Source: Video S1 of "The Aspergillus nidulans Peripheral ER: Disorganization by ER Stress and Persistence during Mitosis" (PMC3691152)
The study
The authors tag an ER protein with GFP at its own gene and use live-cell epifluorescence microscopy to study how the ER is organised in this fungus, which grows by extending its hyphae at their tips. Elsewhere in the paper they test drugs, reductive stress and cell division.

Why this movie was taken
It is part of the basic description of the ER in living hyphae; no drug treatment is mentioned for it. The cells express Sec63-GFP, a membrane component of the translocon, the machinery that delivers newly made proteins into the ER. Single panel, one channel, shown in inverted grey, so darker means more Sec63-GFP. Several hyphal tip cells are in the field. Images were assembled from deconvolved z-stacks, 2 frames per min (30 s apart) for 30 min; the printed clock is min:sec. Cultures were kept at 25–28 °C in minimal medium. No scale bar is visible in the frames supplied.

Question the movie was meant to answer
How is the Sec63-labelled ER distributed along hyphae, and does its arrangement change over time?

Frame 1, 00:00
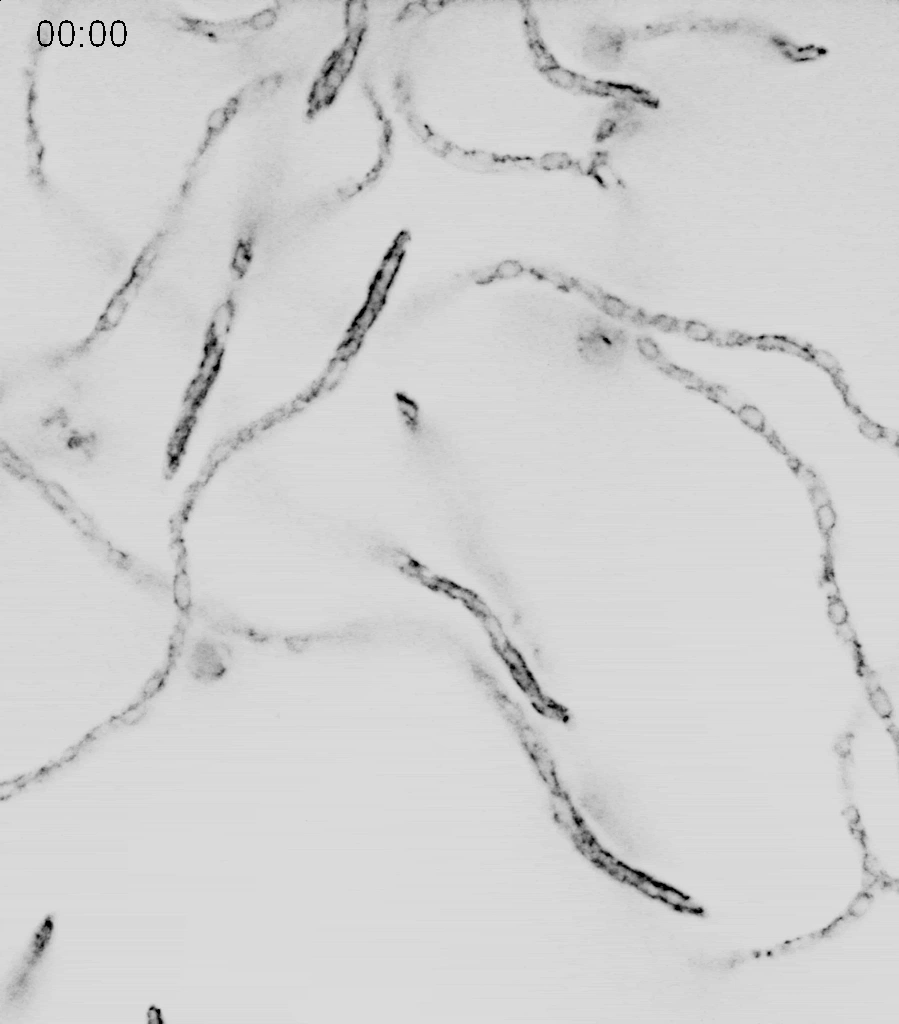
These Aspergillus nidulans hyphae are multinucleate tubes that grow only at their tips, where secretory vesicles deliver membrane and wall-building enzymes. Those cargoes start in the ER, a membrane network continuous with the nuclear envelope. Sec63 sits in that membrane and helps the translocon bring new proteins in, so Sec63-GFP maps the ER and suggests where import capacity is concentrated. The movie asks whether this distribution is polarised and whether it holds as the tip moves.

At the outset the ER is strongly polarised. In most hyphae whose ends are in focus, Sec63 is densest in a long apical stretch, about seven hyphal widths in the long curved hypha of the close-up, as thick, partly lengthwise strands that run along both flanks of the cell and nearly to its end. Behind it the network thins gradually in the curved hypha but falls off abruptly in its neighbour. Older segments carry sparse strands and dots near the cortex, plus spaced rings that are almost certainly nuclear envelopes. Some pale stretches are simply hyphae leaving the focal plane, but sharply focused distal segments are faint too, so the gradient is real. It probably puts secretory capacity near the site of demand; a single frame cannot show which tips are growing.

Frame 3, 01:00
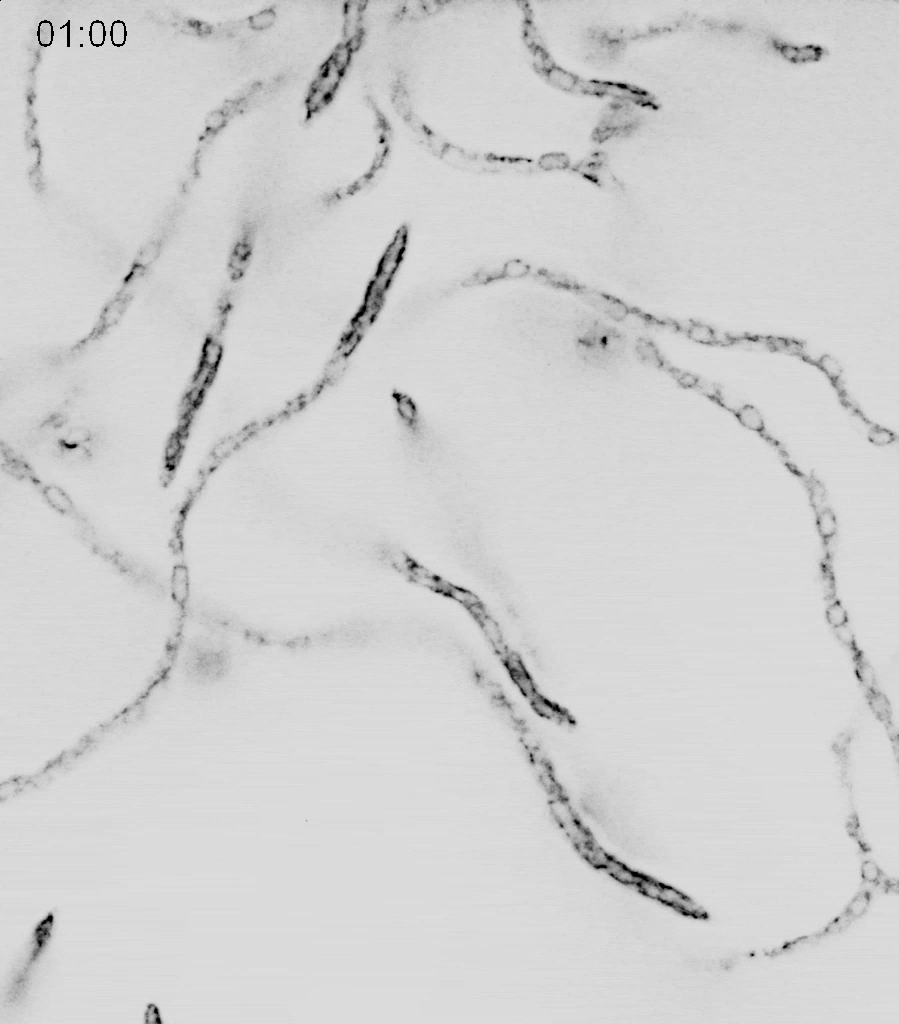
Several hyphae appear to be growing, and their apical ER keeps pace. The tips of the long curved hypha, its neighbour and the two lower central hyphae each lie slightly ahead of where they were, by a fraction of a hyphal width, while Sec63 still reaches almost to the end. One minute is short, and a small tilt or focus change could mimic part of this advance.

Within that stable polarity the network is restless: individual strands and dense patches do not keep the same pattern even over 30 s. ER tubules and sheets are probably being moved and remodelled, so polarity seems to be a maintained density rather than a fixed structure. Several nuclear-envelope rings in older segments remain recognisable, including the one in the curved hypha, now more elongated and squared.

The rear of the curved hypha's dense zone has sharpened into a step, as its neighbour's already was, although shifting strands or focus may exaggerate it.

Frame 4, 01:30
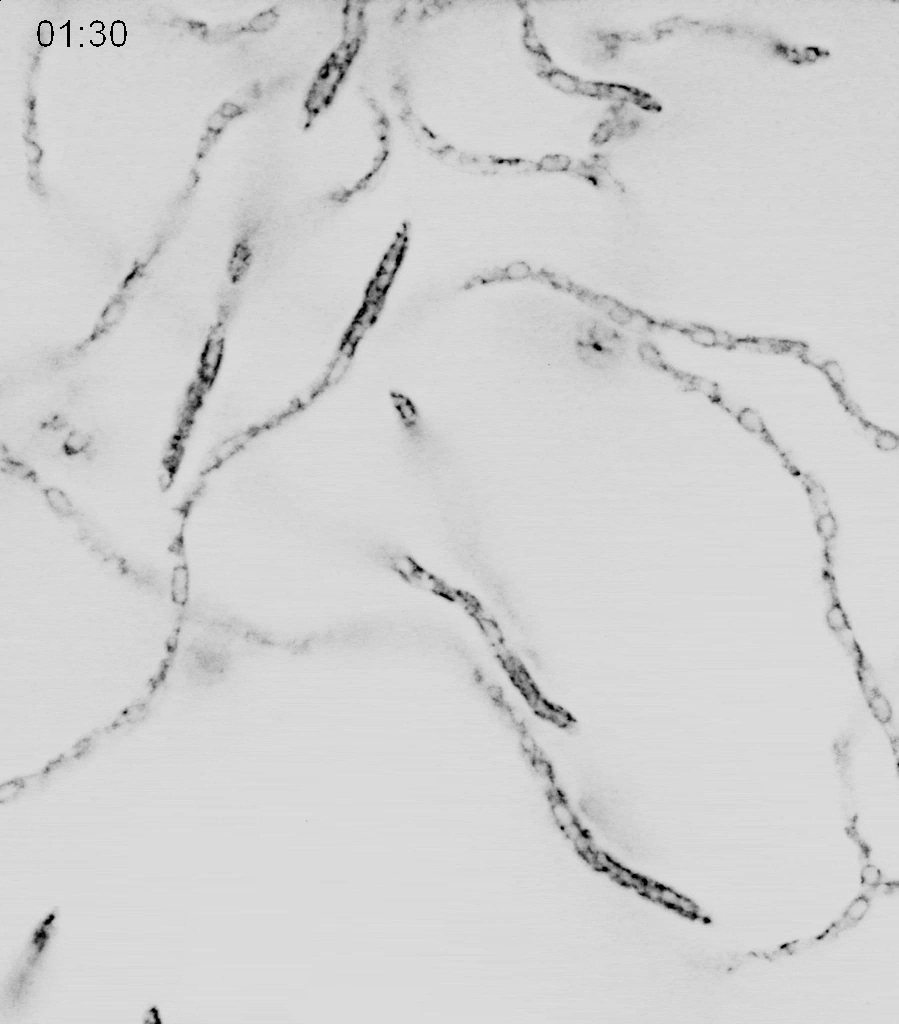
The ER keeps its polarity while its finer architecture keeps turning over. In the curved hypha and its neighbour, the dense Sec63 zone still ends abruptly in nearly the same place after another 30 s. The step is therefore more likely a real feature of these cells than a chance arrangement of strands, although a fixed focal plane could also help preserve it.

Inside that zone, strands have rearranged into a different pattern of short segments and patches around pale spaces. Just behind it in the curved hypha, a long, faintly outlined space probably marks a nucleus in its envelope; farther back, small patches have redistributed along the cortex. The squared envelope there and many rings in older segments have barely moved, so peripheral ER seems to remodel faster than nuclei shift. Motor-driven transport or cytoplasmic flow could contribute, but 30 s sampling cannot track individual strands.

Several tips advance only slightly, with dense ER still close behind, consistent with continued slow growth.

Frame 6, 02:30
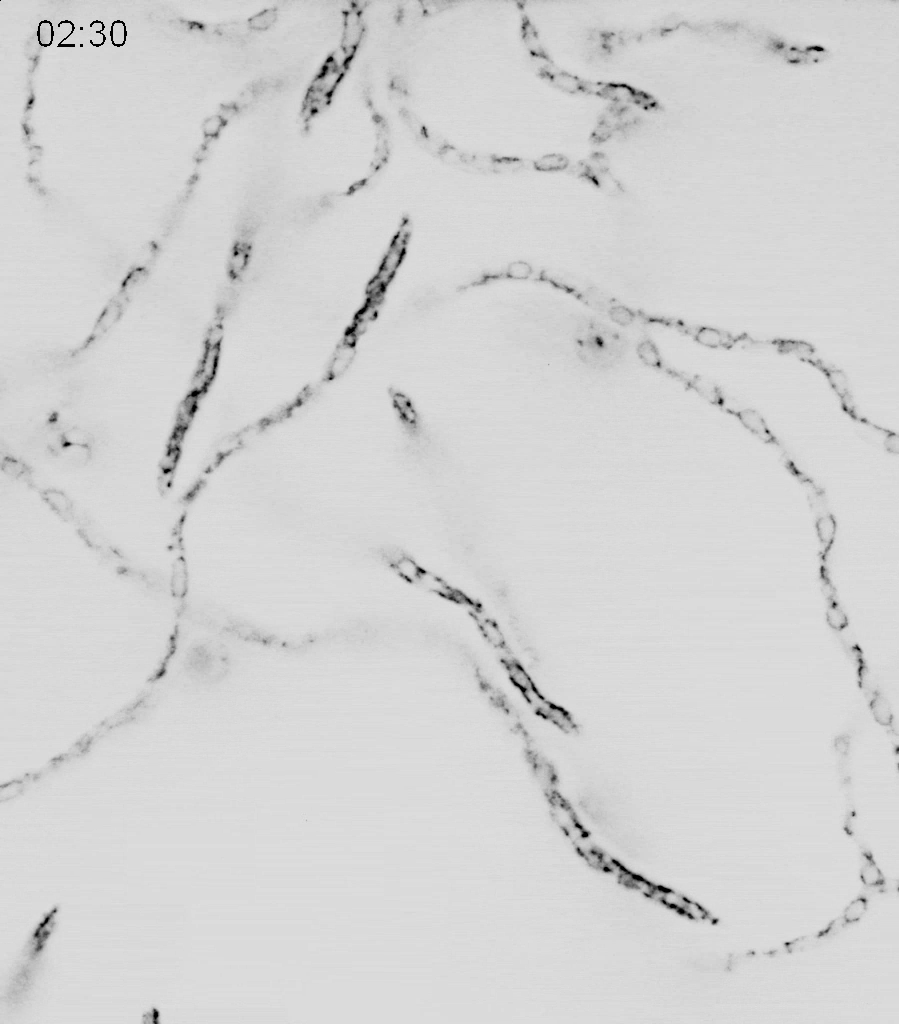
The apical ER zone seems to travel with the growing tip. In the curved hypha, the tip and the rear edge of the dense Sec63 stretch have both moved slightly forward over the minute, leaving the stretch about the same length. The shift is small, but it suggests a zone held relative to the tip rather than fixed in the cytoplasm. The lower central hyphae also advance.

Inside these zones the strands have rearranged again. In the upper of the two lower hyphae, Sec63 now outlines a pale oval behind the tip, possibly a nucleus, where the membrane looked more filled in.

The earlier impression of nearly stationary nuclei needs correcting: in the older hypha leading to the field's edge, several envelopes drift the same way along the cell, while one farther back and most in the adjacent hypha hardly move. Cytoplasmic flow or microtubule-based pulling could explain this. The curved hypha's squared envelope looks slimmer and fainter, perhaps from deformation, rotation or focus.

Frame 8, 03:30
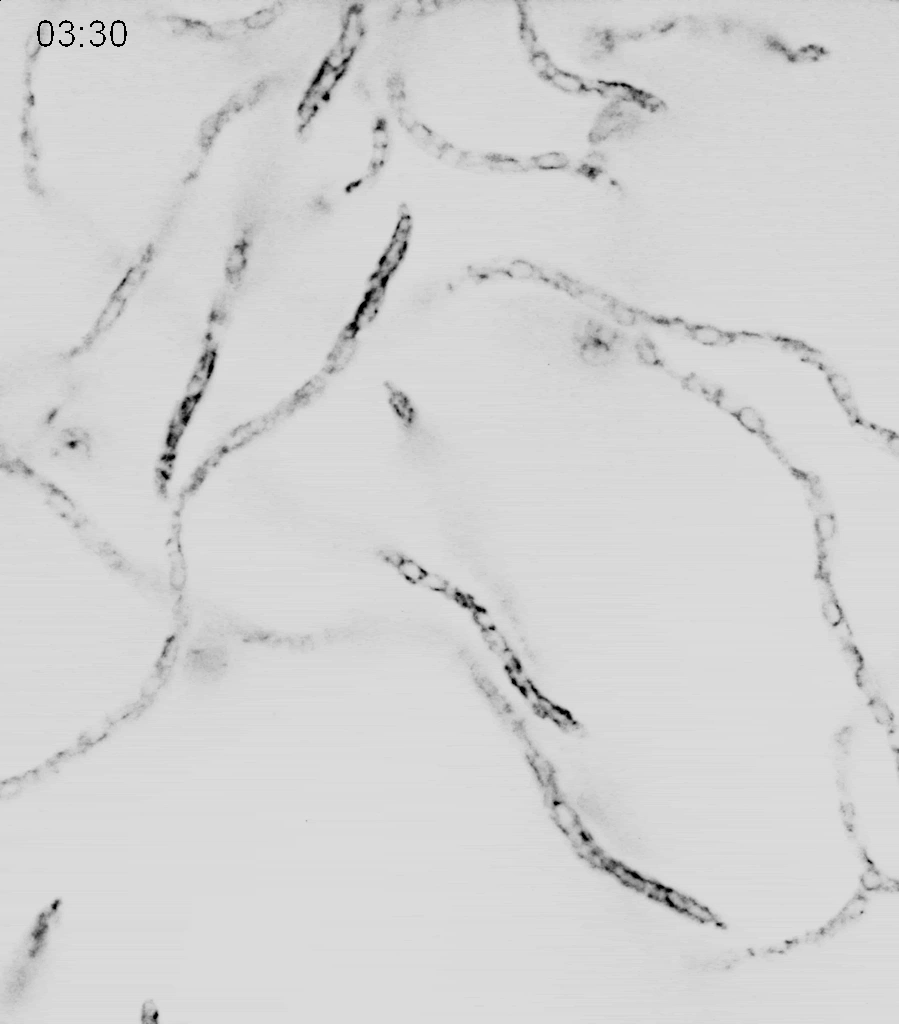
The dense apical ER keeps its place behind advancing tips. In the lowest central hypha and the curved hypha, the tips move forward again by a fraction of a hyphal width, and Sec63 still reaches almost to the end. The rear of the dense zone also shifts forward in the neighbour of the curved hypha, strengthening the case for a zone held relative to the tip.

Behind that zone in the curved hypha, discrete Sec63 patches give way to a smoother, fainter network along the flanks. Tubules and small sheets could be spreading out there, but strands soften at the same moment in every hypha and the signal is below its starting level at the apices as well as in old segments, so a field-wide focus or contrast change is the simpler reading. The tip-to-rear gradient survives it. In the lowest central hypha, a clearer oval, probably a nuclear envelope, appears just behind the densest ER.

The nuclear drift noted in the older hypha does not continue: most envelopes hold position and one moves slightly back, so it was probably intermittent rather than steady flow.

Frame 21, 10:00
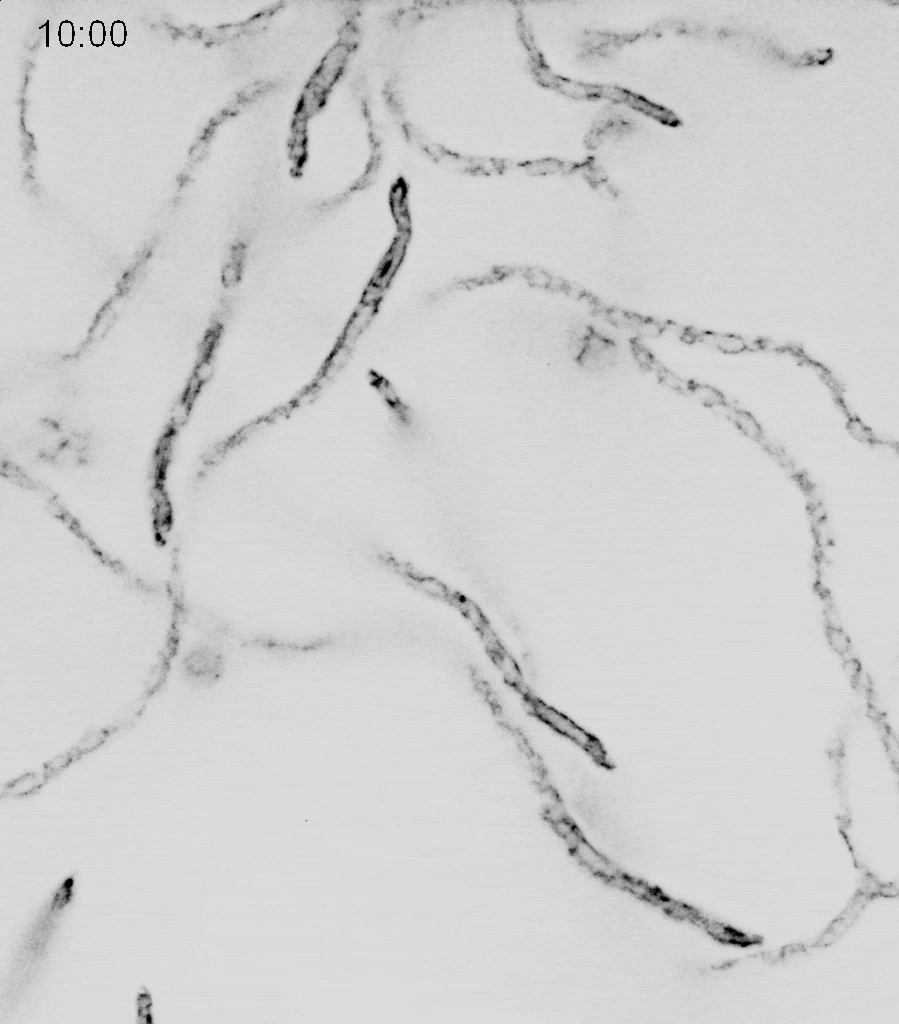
Tip growth is now unmistakable, and the cells keep newly formed apices filled with dense ER. The neighbour of the curved hypha and both lower central hyphae extend by well over two hyphal widths, with Sec63 reaching almost to their ends, so ER expansion or import into the apex must keep up with elongation. The curved hypha gains about two: its new growth turns roughly 25° off the old axis from about 4:00, then its tip almost halts from 8:30 while the others continue. In Neurospora, growth direction generally follows the Spitzenkörper, the vesicle cluster at the apex (PMC6613077), which is not labelled here.

In the curved hypha and its neighbour the densest ER follows the tip, and in the curved hypha its length hardly changes, about seven hyphal widths. What changes is the ER behind: fainter membrane fills in, so the rear step softens into a gradient. Coarse patches become a finer, more continuous network, probably through ER redistribution, although nuclear rings are also less distinct in several older segments, so a focus or contrast change may contribute.

The neighbour reaches an older part of the curved hypha at about 4:30 and grows on past it. A stretch of the curved hypha there drops out of view, probably pushed out of focus rather than emptied of ER.

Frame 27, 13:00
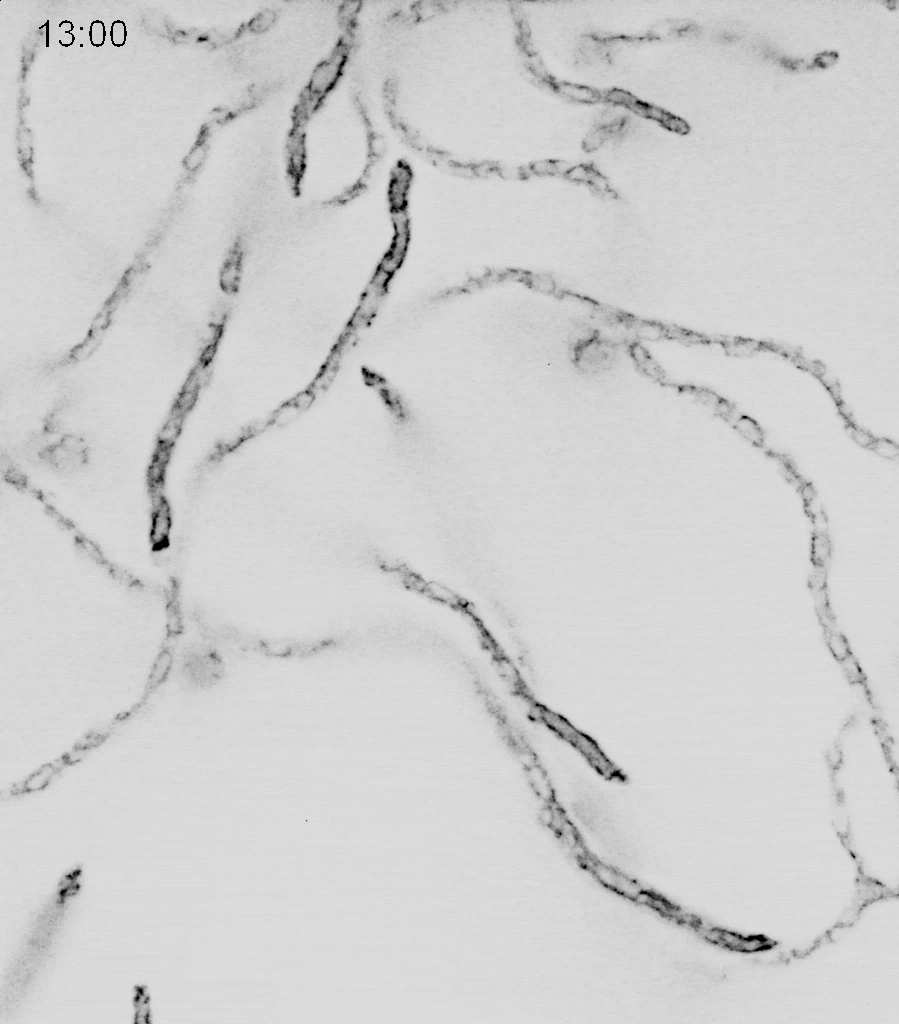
The hyphae keep extending and refilling each newly formed apex with ER, so the polarised arrangement outlasts its changing strands. Both lower central hyphae gain about one hyphal width at a steady pace. The curved hypha gains nearly as much but unevenly: its tip stays almost still until about 12:00, then advances by more than half a width in a minute, along the axis set by its bend. Growth therefore paused and resumed in this one tip, and the pause did not cost it its apical ER. That ER, earlier open strands along the flanks, now looks more filled in.

In the neighbour, growing the opposite way, the ER front gains only about half a width and stalls from about 12:00. Sec63 there outlines a pale space just behind a dense apical cap. This is probably an ER-bounded gap or an organelle, but without a nuclear marker I would not call it a nucleus.

Nuclear-envelope-like rings stand out again in several older segments, so their fading at 10:00 was reversible, probably through focus or movement rather than loss of envelope ER. Their Sec63 signal stays weak, preserving the tip-to-rear gradient.

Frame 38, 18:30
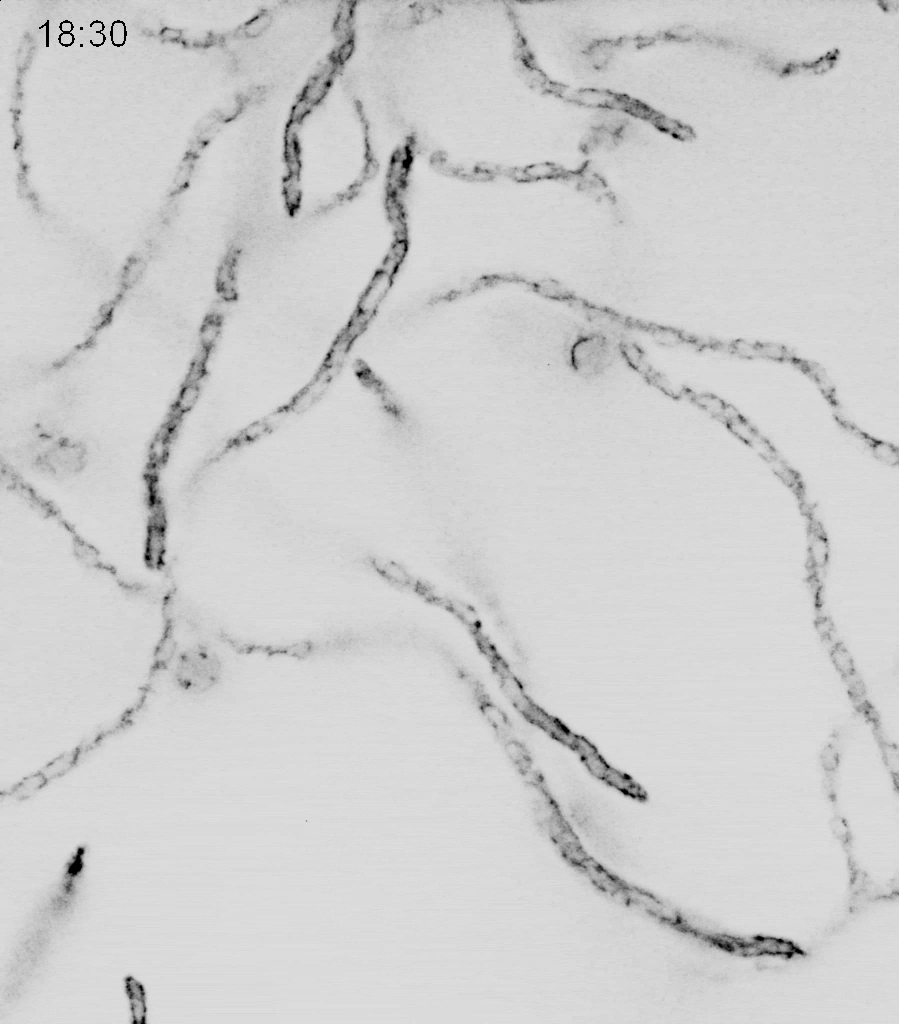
The tip cells keep elongating and refilling their apices with ER, while the ER behind the tip opens into a row of Sec63-bounded compartments. The curved hypha and both lower central hyphae gain roughly one and a half hyphal widths; the neighbour gains about two thirds of a width, its ER front creeping for most of the interval. Sec63 still reaches almost to each end.

The curved hypha also swings back: from about 14:00 to 15:00 its tip leaves the bent axis and heads about 25–40° to the other side, near its original direction, as it closes on and then crosses another hypha. The swing begins before the two appear to touch, so contact is not obviously its cause.

In the curved hypha, clear elongated ovals now line up behind the dense apical stretch. They probably include nuclear envelopes sharing the cell with cortical ER, but no nuclear marker confirms this, and similar spaces opened and closed earlier. Sharper outlines in nearby rounded cells, probably swollen spores, suggest that a focus change contributes.

The neighbour's dense cap and the pale space behind it have given way to membrane along both flanks, so that arrangement was temporary. In the upper of the two lower hyphae, the rear step has softened into a gradient. Tip polarity therefore persists without a fixed apical cap.

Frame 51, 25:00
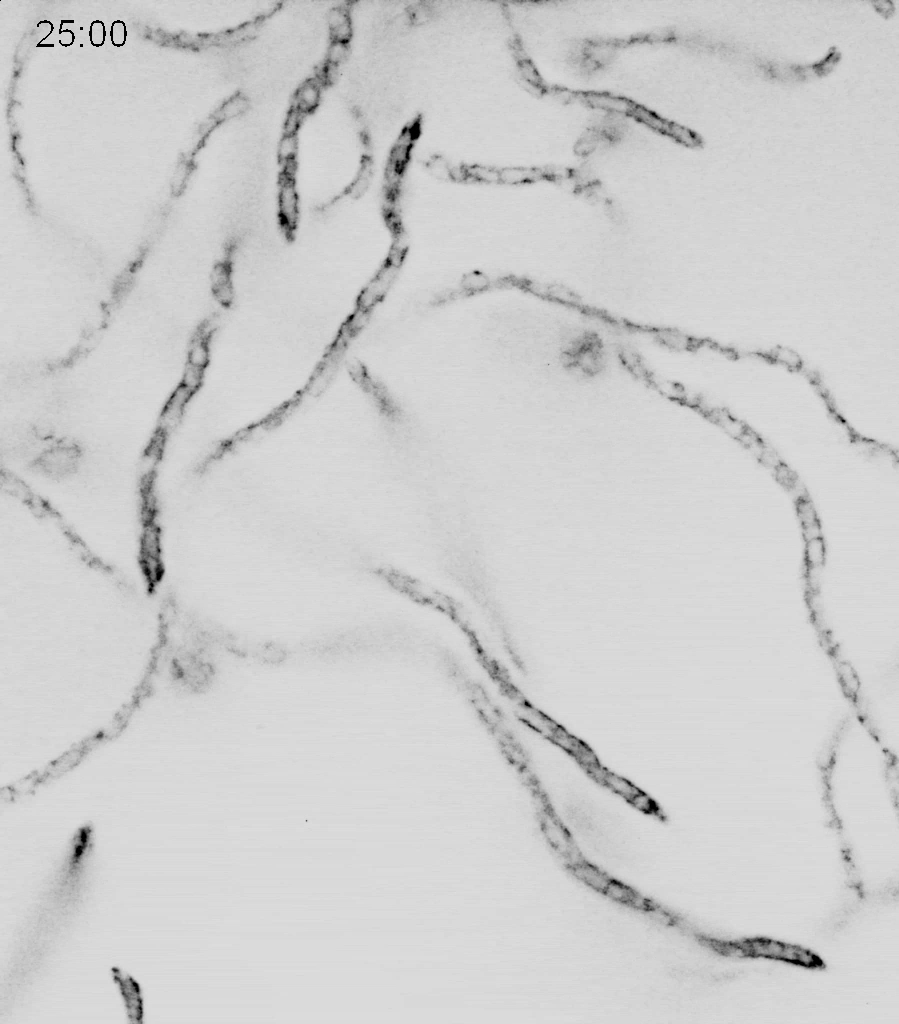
The tips keep extending, but most more slowly, and each still fills its new apex with Sec63-rich ER. Both lower central hyphae, the curved hypha and its neighbour gain only about one hyphal width or slightly more in 6.5 min, against two or more over the equal span to 10:00. The neighbour is the exception to a steady decline, since it has sped up again after nearly stalling. Mild light stress or natural variation could explain the slowing; slight field drift limits precision.

Sharp steps in ER density are back. In the curved hypha, the dense stretch now runs from the tip to a narrow neck at its bend, about six hyphal widths. That rear edge formed around 20:00 to 21:00, as the ER behind the bend thinned. The bend has stayed put while the tip moves on, which weakens the idea of a zone carried at fixed length behind the tip. Cell shape may locally restrict ER there; nothing shown identifies a septum. In the lowest hypha a sparse gap has opened behind the dense end since about 20:00, also at a fixed place along the cell.

The curved hypha's row of clear ovals has largely filled in with patches, although the largest lasted until about 22:00. Either nuclei have moved or some of those spaces were ordinary gaps in the network. Softer spore outlines suggest focus contributes.

